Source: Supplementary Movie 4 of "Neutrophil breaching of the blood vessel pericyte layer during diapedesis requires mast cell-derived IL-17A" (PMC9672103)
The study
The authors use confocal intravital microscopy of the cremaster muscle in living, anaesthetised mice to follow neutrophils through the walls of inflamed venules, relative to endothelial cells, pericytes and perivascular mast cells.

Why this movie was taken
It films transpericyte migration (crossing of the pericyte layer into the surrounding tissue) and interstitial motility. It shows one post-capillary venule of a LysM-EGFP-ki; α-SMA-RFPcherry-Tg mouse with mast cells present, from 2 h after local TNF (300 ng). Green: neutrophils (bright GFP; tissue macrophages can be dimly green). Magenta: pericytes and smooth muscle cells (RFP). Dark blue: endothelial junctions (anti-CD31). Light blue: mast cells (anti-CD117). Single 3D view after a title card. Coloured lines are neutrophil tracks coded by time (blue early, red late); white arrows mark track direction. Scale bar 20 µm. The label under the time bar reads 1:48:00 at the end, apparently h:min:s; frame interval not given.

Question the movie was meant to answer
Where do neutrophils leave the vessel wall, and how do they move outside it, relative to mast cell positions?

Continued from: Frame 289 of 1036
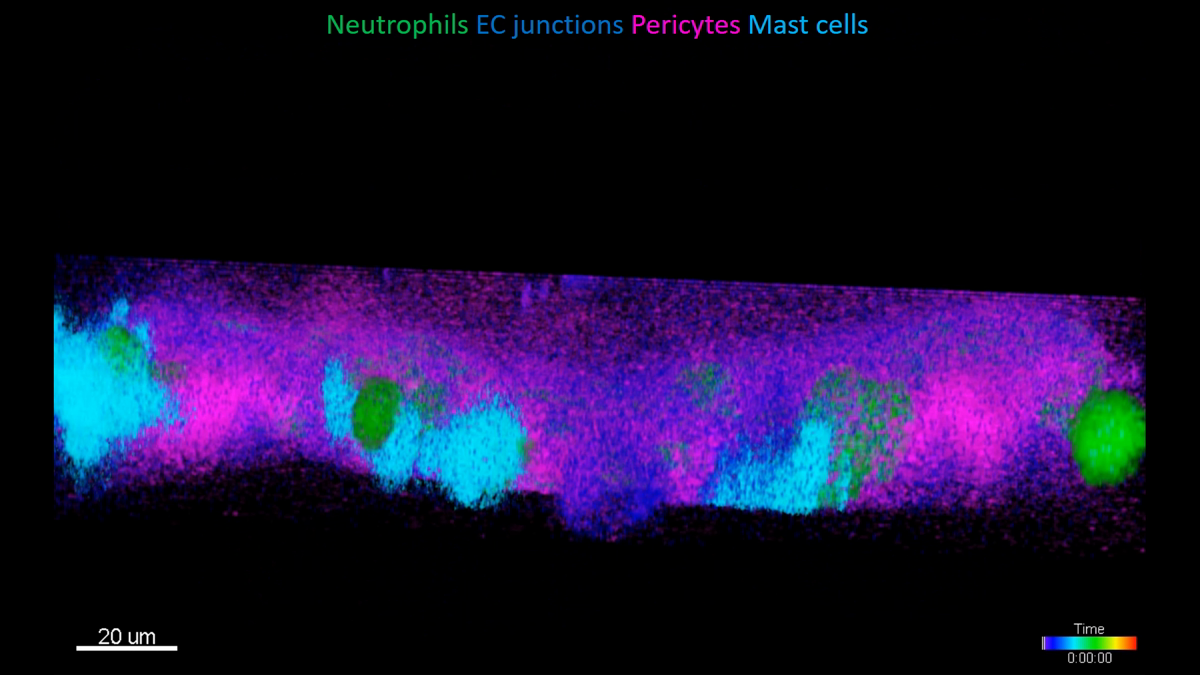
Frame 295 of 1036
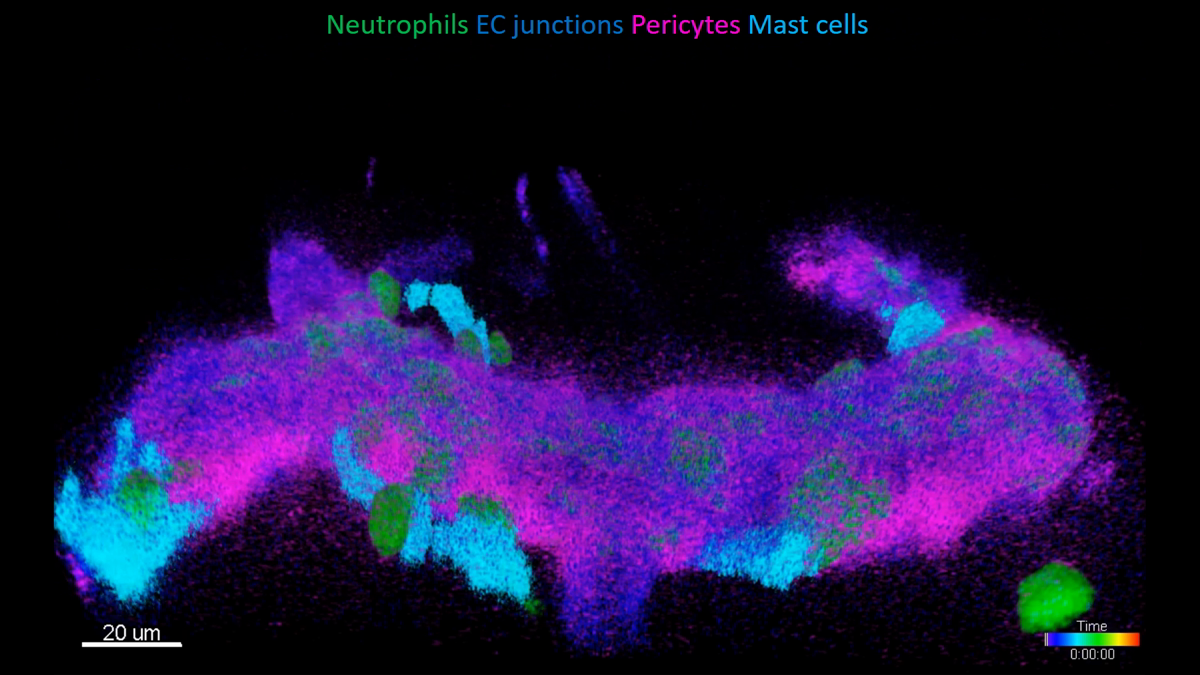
The neutrophils, mast cells and wall are still in their 2 h TNF starting state: the clock reads 0:00:00, and the view has swung past edge-on to the venule's opposite face. From here the venule presents a largely continuous, rounded wall of α-SMA and CD31 signal, with most neutrophils showing only faintly through it. That fits cells in the lumen or beneath the pericytes, and the cut face now turned away.

The mast cell that was below the venule is probably the slender one now on the far side. Three neutrophils lie close to it, one near one end and two at the other, so the flanking cell I called less secure seems to be a real neighbour. On the near side, one neutrophil stays between CD117-positive parts, and another nestles against a broad mast cell.

The isolated neutrophil is clear of the wall, with no mast cell nearby. The CD31-rich projection now looks like a side branch, as suspected.

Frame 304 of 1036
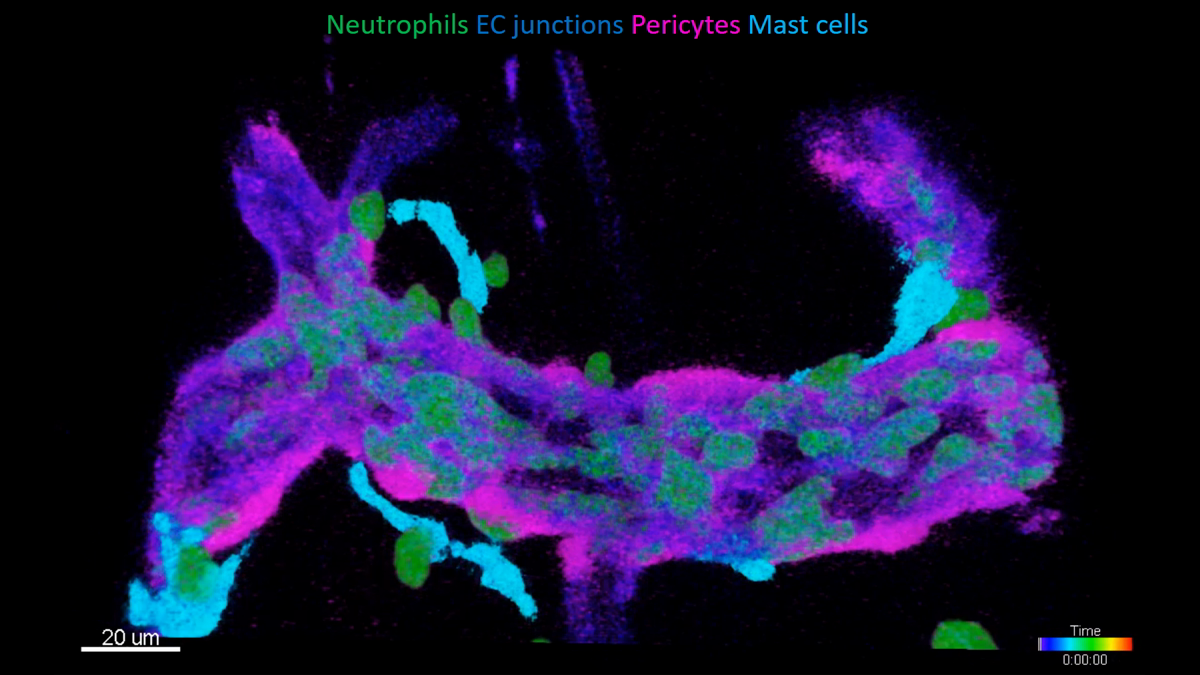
The neutrophils, mast cells and wall remain in their 2 h TNF starting state: the clock reads 0:00:00, and the view has turned from edge-on to look more squarely at the venule.

From here many neutrophils inside the venule's outline separate into rounded or elongated cells roughly 8–10 µm across, spread along its length. The continuous wall I described last time therefore partly reflected looking through more overlapping CD31 and α-SMA signal. A large merged mass remains near the side-branch junction, probably several touching cells. Lumen and sub-endothelial space still cannot be told apart.

The turn also reveals a neutrophil tucked between a mast cell, a side branch and the main venule. That mast cell extends a thin process along the pericyte sheath, past another neutrophil at the wall, so its reach may exceed its cell body. Yet one neutrophil bulges from the mid-venule wall without a neighbouring mast cell, so any exit there may not need direct contact.

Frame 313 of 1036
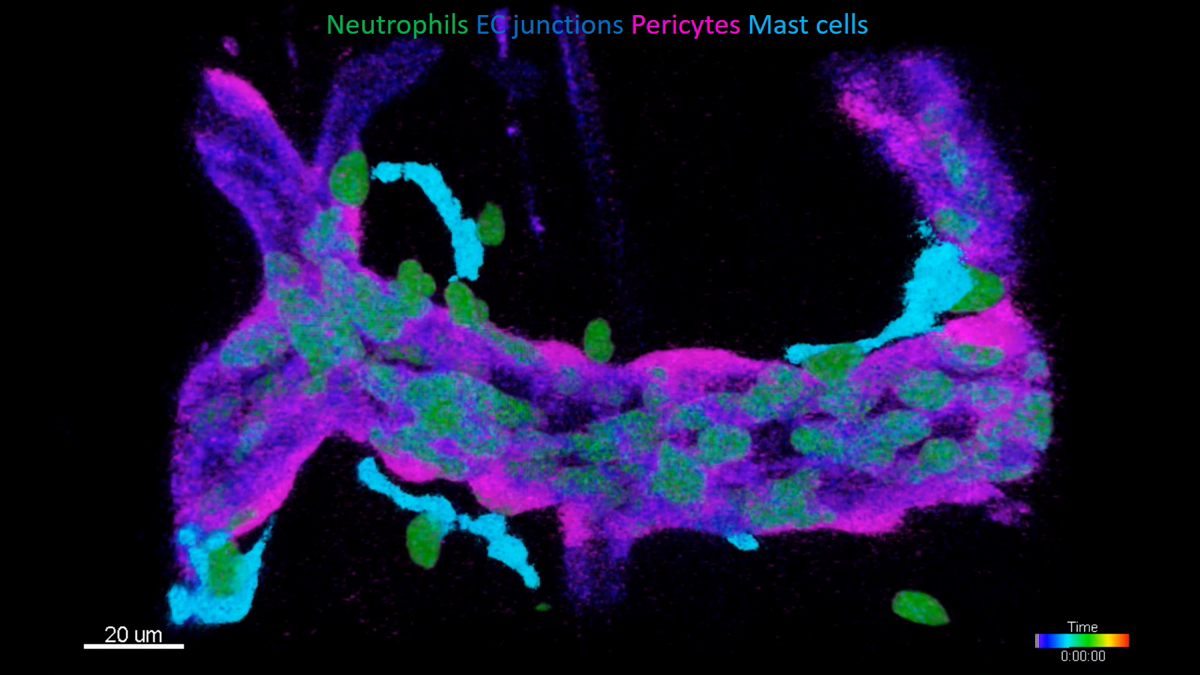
The neutrophils, mast cells and wall are still in their 2 h TNF starting state: the clock reads 0:00:00, and the view is only turning further toward face-on.

This angle sharpens one candidate exit site. The mast cell at the side branch now shows its thin process passing along the outer side of a neutrophil at the wall, with stronger α-SMA signal on either side of that cell. The neutrophil may therefore sit in a pericyte gap beneath the process, where mast cell mediators would have little distance to diffuse, although weak labelling or overlap could mimic a gap. The second neutrophil stays wedged between the mast cell body, the branch and the venule.

The mid-wall neutrophil I described as bulging now stands almost clear of the sheath, so it has probably largely crossed already, still without a mast cell beside it. Mast cell contact therefore seems unnecessary at that position now, though it could have mattered earlier.

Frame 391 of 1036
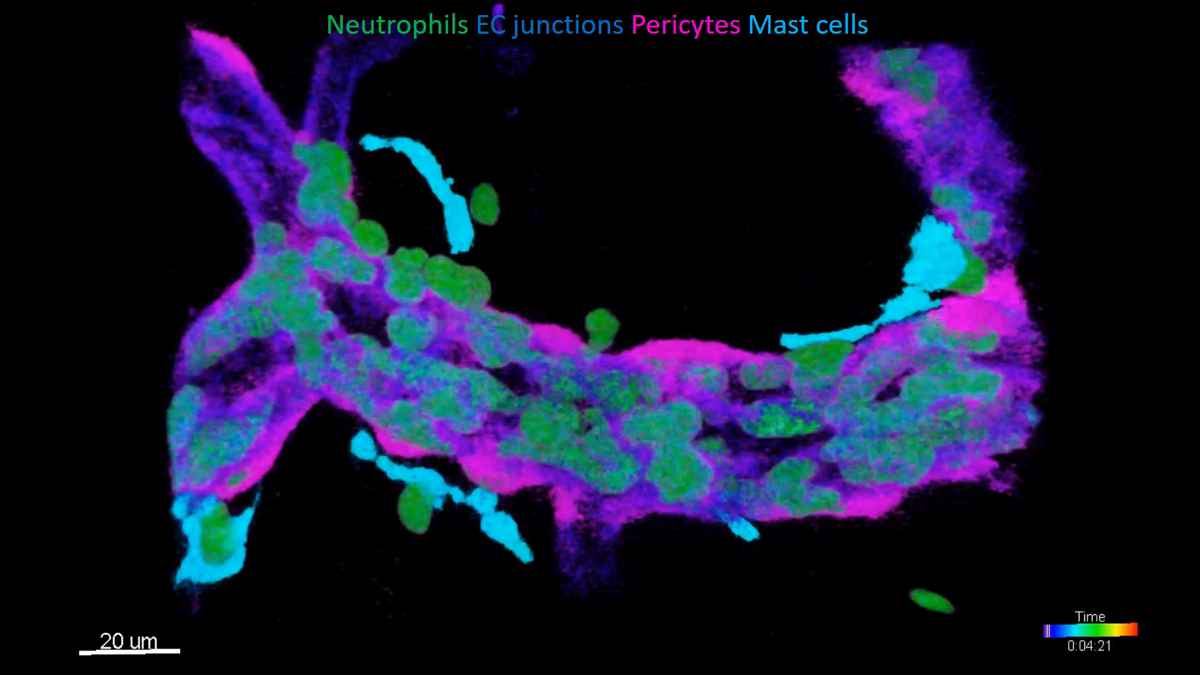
The neutrophils are now being followed in real time: the clock has started and reads 0:04:21. In these first four minutes the cells inside the venule rearranged much more than those outside. Clusters within the α-SMA-positive outline changed, and neutrophils now occupy parts of the side branch that looked nearly empty, as expected if cells crawl along or beneath the endothelium, or arrive with the blood. The rendering also became smoother, so wider dark gaps and slimmer mast cells are not evidence of wall opening or mast cell shrinkage.

Near the junction, more rounded neutrophils bulge from the upper wall, possibly early pericyte crossing. The neutrophil that touched the curved mast cell's tip by the branch is no longer there; it probably shifted back along the branch wall, so that contact was brief.

The neutrophils under the mast cell process, beside two other mast cells and at the mid-wall site barely moved. The mid-wall cell still meets the sheath, so its exit may be incomplete.

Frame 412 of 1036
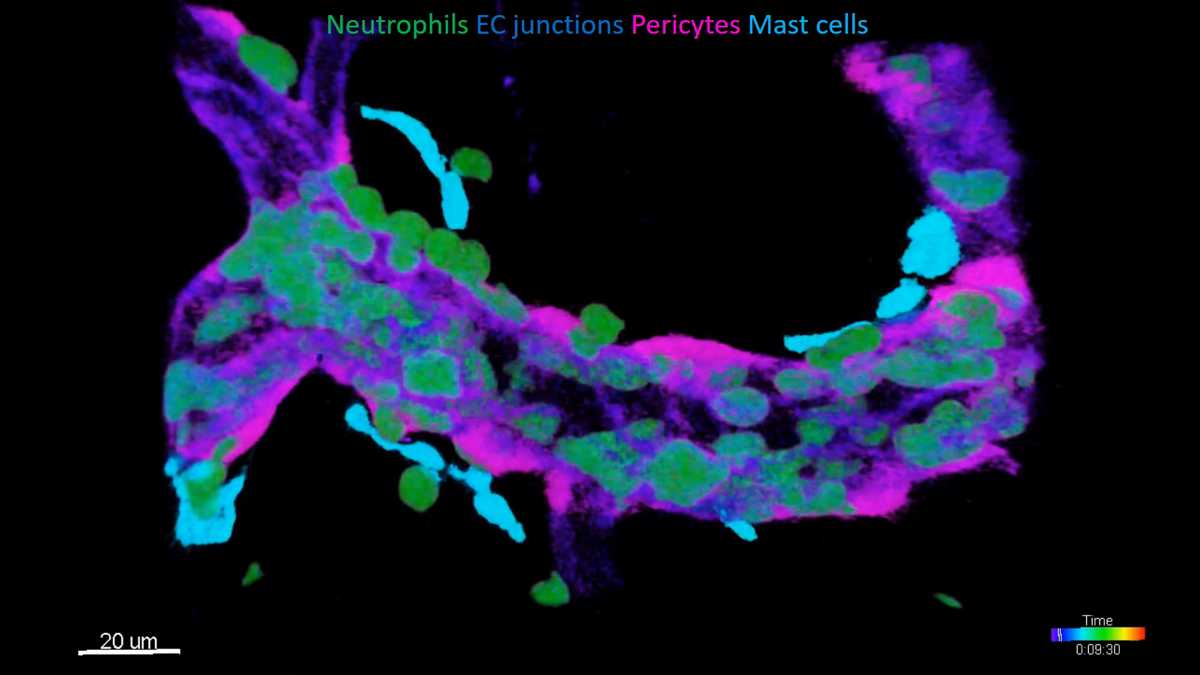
Neutrophils are now crossing or travelling along the wall at several sites, at very different speeds. The clearest new event is on the wall opposite the curved mast cell, beside the elongated mast cell that runs along that side. A small LysM-EGFP bulge appears at the pericyte margin around 7 min and then fills the space between the sheath and that mast cell's junction-side end. It is probably a neutrophil pushing through a pericyte gap, although its trailing part is veiled. Meanwhile, an elongated neutrophil, probably the one that had touched the curved mast cell's tip, moves roughly 20 µm up a side branch at about 5 µm/min, a speed that fits wall crawling rather than transport by blood flow.

The row on the wall facing the curved mast cell stays put, so those cells are perhaps held at the pericyte layer. The mid-wall neutrophil broadens back into the sheath; it has stalled there, or a second cell is following it.

Mast cell contacts diverge: the neutrophil beside the curved mast cell shifts to touch it, while the one wedged against the body of the branch-side mast cell shrinks and is lost from view by about 9 min. The isolated neutrophil vanishes and returns smaller, probably by leaving the imaged depth, so two newly seen tissue neutrophils need not be fresh exits.

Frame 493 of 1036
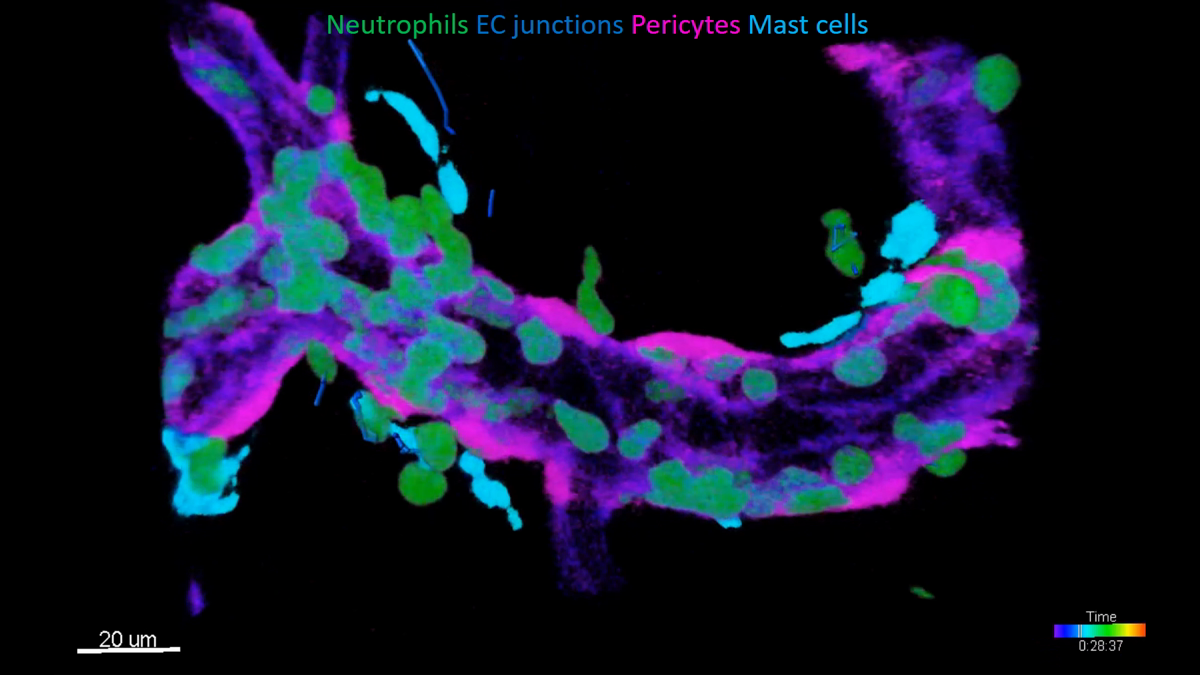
Neutrophils now cross the pericyte layer both beside mast cells and away from them. The neutrophil under the branch-side mast cell process elongates through the gap between CD117-positive parts at about 15 min and is outside by 19 min. It moves roughly 15 µm from the wall, then lingers within about 10 µm of the mast cell on a folded track, so the mast cell might be retaining it. A small bulge later appears briefly in the same gap, hinting at reuse but not a second exit. On the opposite wall of that branch, another neutrophil narrows to an hourglass across the wall at about 13 min and is outside by 15 min. It is about 20 µm from the same mast cell with the branch between them, so this exit probably needs no contact.

My "held" reading of the row was only temporary: a pair at its end splits by about 16 min, and the leading neutrophil crawls along the curved mast cell at roughly 3.5 µm/min and out of view, so proximity does not always hold cells. Several gather around the elongated mast cell on the other wall, and one that emerged in the crotch of the junction at about 11 min stays there.

The mid-wall site, with no mast cell within about 20 µm, holds two neutrophils: they separate at about 25 min, then touch again. Along the straight venule the neutrophil load falls by about a third while the junction stays crowded; the few visible exits probably do not account for this, so detachment or crawling likely contributes.

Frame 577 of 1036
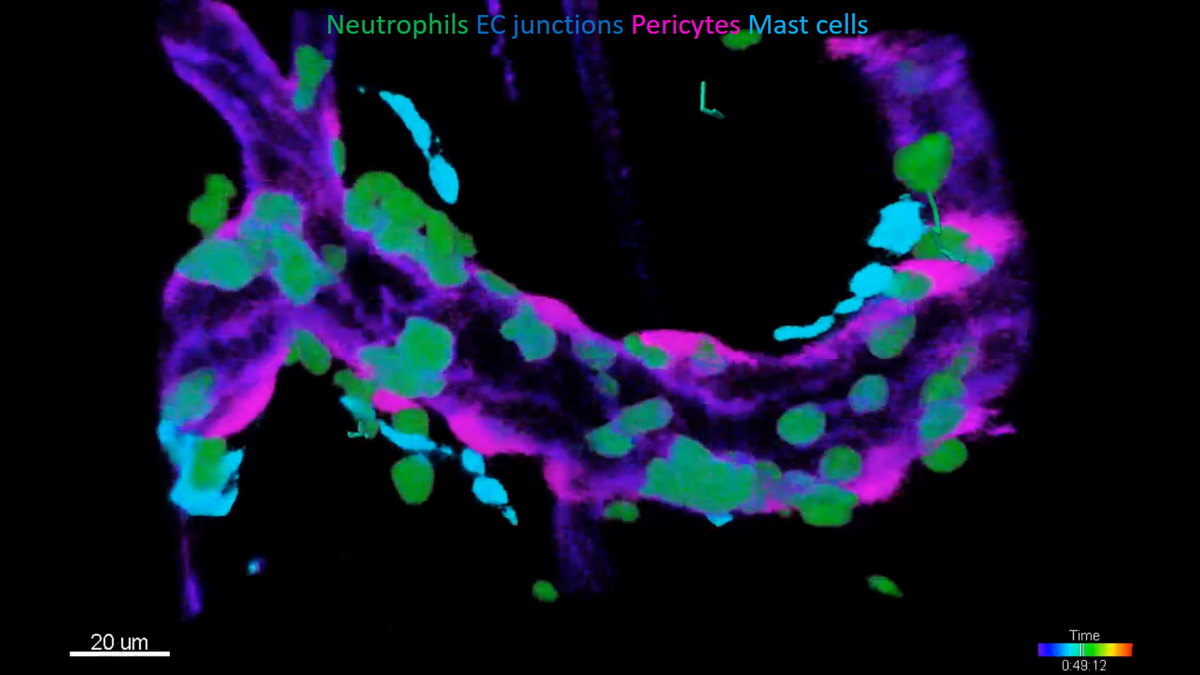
A second neutrophil now leaves beside the branch-side mast cell, but through a different gap. The first cell stops lingering after about 30 min and crawls roughly 40 µm away through the interstitium at 2–3 µm/min. It slows again around 40–44 min, when it is already about 40 µm from that mast cell. My retention idea therefore shrinks to a pause, and pausing does not need a mast cell beside the neutrophil.

At about 41 min another neutrophil swells at the pericyte layer on the other side of the mast cell body, in the corner with the branch, then squeezes past the mast cell and is beside the branch by 49 min. Its track starts within the wall and crosses about 20 µm from the first cell's gap; further neutrophils still occupy both places. Separate permissive openings, mast cell cues, or both could explain exits on both sides of one mast cell.

A clear exit also occurs far from mast cells: at the opposite corner of the junction, a neutrophil bulges through the wall from about 37 min and lies outside by 45 min, some 50 µm from the nearest visible mast cell. The mid-wall neutrophils shrink and vanish at about 36 min, then one reappears just clear of the sheath at 38–41 min before being lost again. Movement in and out of the imaged depth explains this best, so its exit remains unproven. Beside the elongated mast cell, tracked neutrophils shift back and forth while a rounded neighbour hardly moves. The row facing the curved mast cell remains packed along the wall.

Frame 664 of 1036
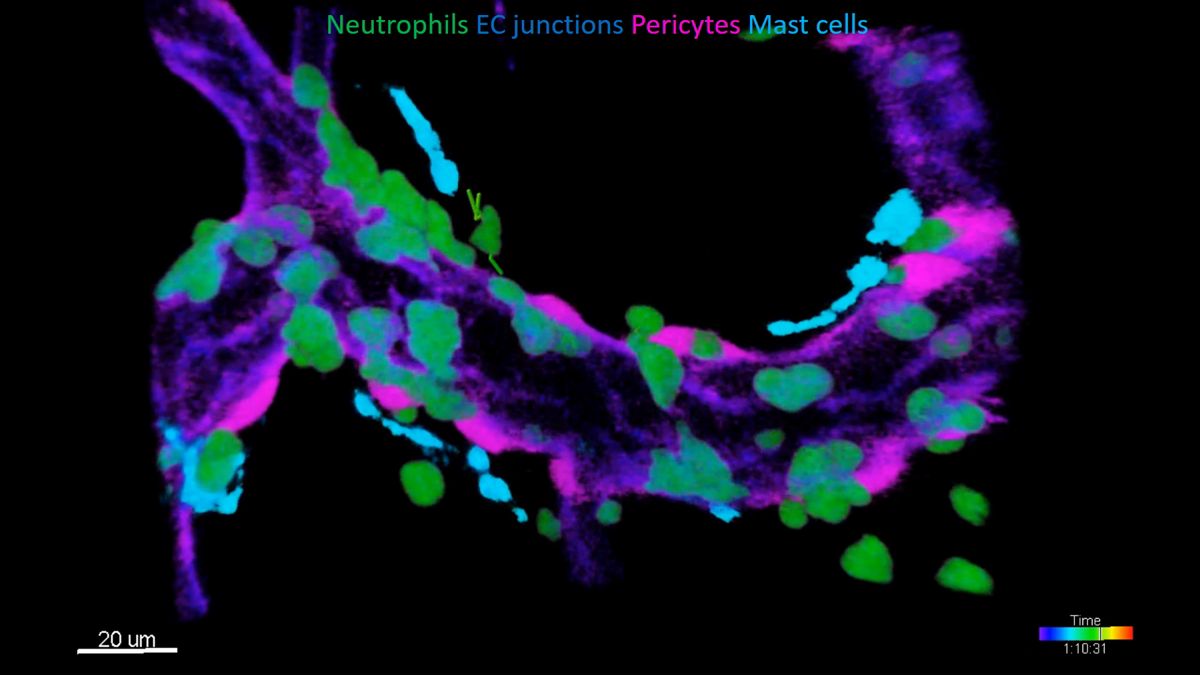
The second neutrophil to leave beside the branch-side mast cell does not linger as the first did. It crosses over the branch, then crawls away on a zigzag path at about 4–5 µm/min, reaching the area the first cell crossed and the edge of view by about 1:00–1:03. So this mast cell does not impose a pause on every cell, though a shared tissue route or chemokine cue is possible. Neutrophils still sit in the openings beside it.

A new exit appears near the curved mast cell's tip. At about 1:03 a neutrophil leaves the packed row's wall, moves 10–15 µm toward the tip, then hovers with a folded track by 1:10. The row now continues along the branch wall.

Away from mast cells, neutrophils again bulge through the mid-wall from about 53 min, within about 8 µm of the earlier mid-wall cells and over 20 µm from the nearest mast cell. This looks like a recurring weak point between pericytes; preferred exit sites in the pericyte sheath are known from other work (PMC6456621). The neutrophil that left at the junction's far corner crawls about 15 µm along the branch by 1:00 and is lost, and another emerges at the far end of the venule at about 58 min, also without a mast cell beside it.

The tracked neutrophil at the elongated mast cell stays close to it before it is lost from view, perhaps hidden or out of depth, while its rounded neighbour barely moves. More tissue neutrophils appear beyond that side of the venule, but their exits are unseen.

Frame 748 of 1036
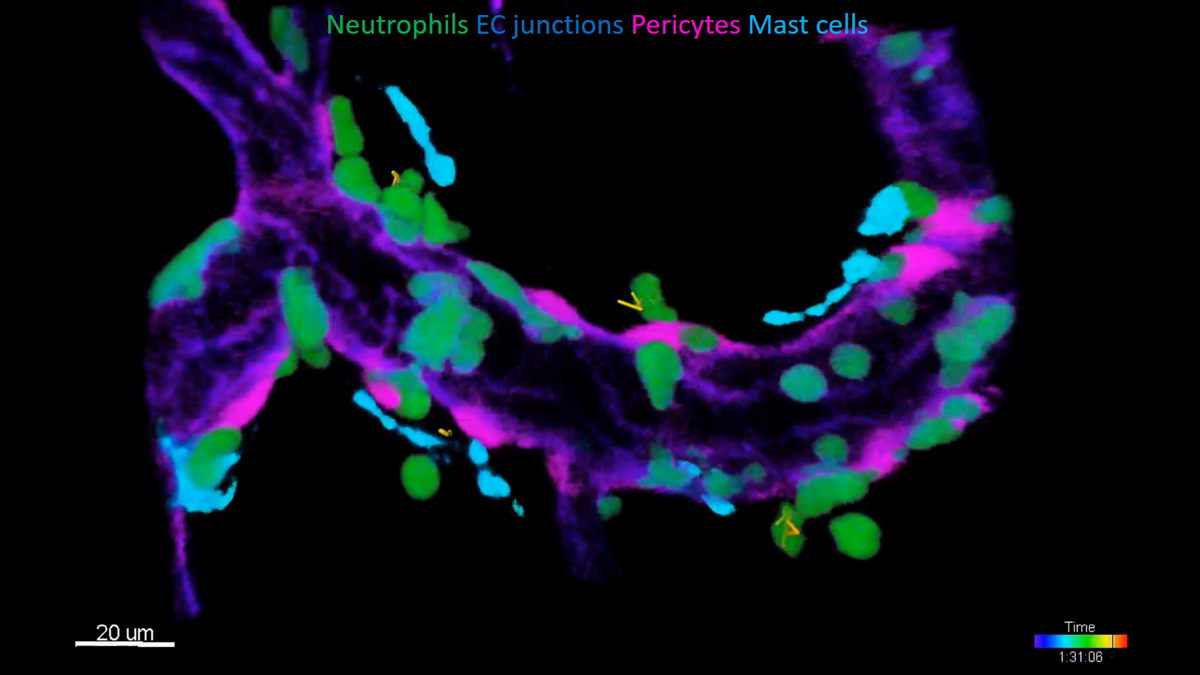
Neutrophils keep crossing the pericyte layer both beside mast cells and away from them, and pausing at the exit now looks separable from mast cell contact. The neutrophil hovering at the curved mast cell's tip was only paused: after about 1:13 it crawls along that mast cell at roughly 4–5 µm/min and leaves view by 1:20. By contrast, a neutrophil at the recurring mid-wall site extends outward between pericytes with no mast cell within about 20 µm, yet stays near its exit on a folded track. Slow rear detachment or local searching could hold it there.

On the wall opposite, where several neutrophils crowd the pericyte margin, one probes outward at about 1:22, draws back, and is largely outside by 1:31, also on a folded track. A small mast cell lies about 15 µm along the wall, too far to infer contact but within plausible reach of diffusing mediators.

The row facing the curved mast cell loosens as one neutrophil bulges toward it. At the elongated mast cell, a neutrophil fills the pericyte gap. Its rounded neighbour has shifted by only about 2 µm since 10 min, so it is either firmly retained or a resident LysM-expressing cell, although its signal is as strong as that of crawling neutrophils. The openings beside the branch-side mast cell remain occupied, without another clear exit.

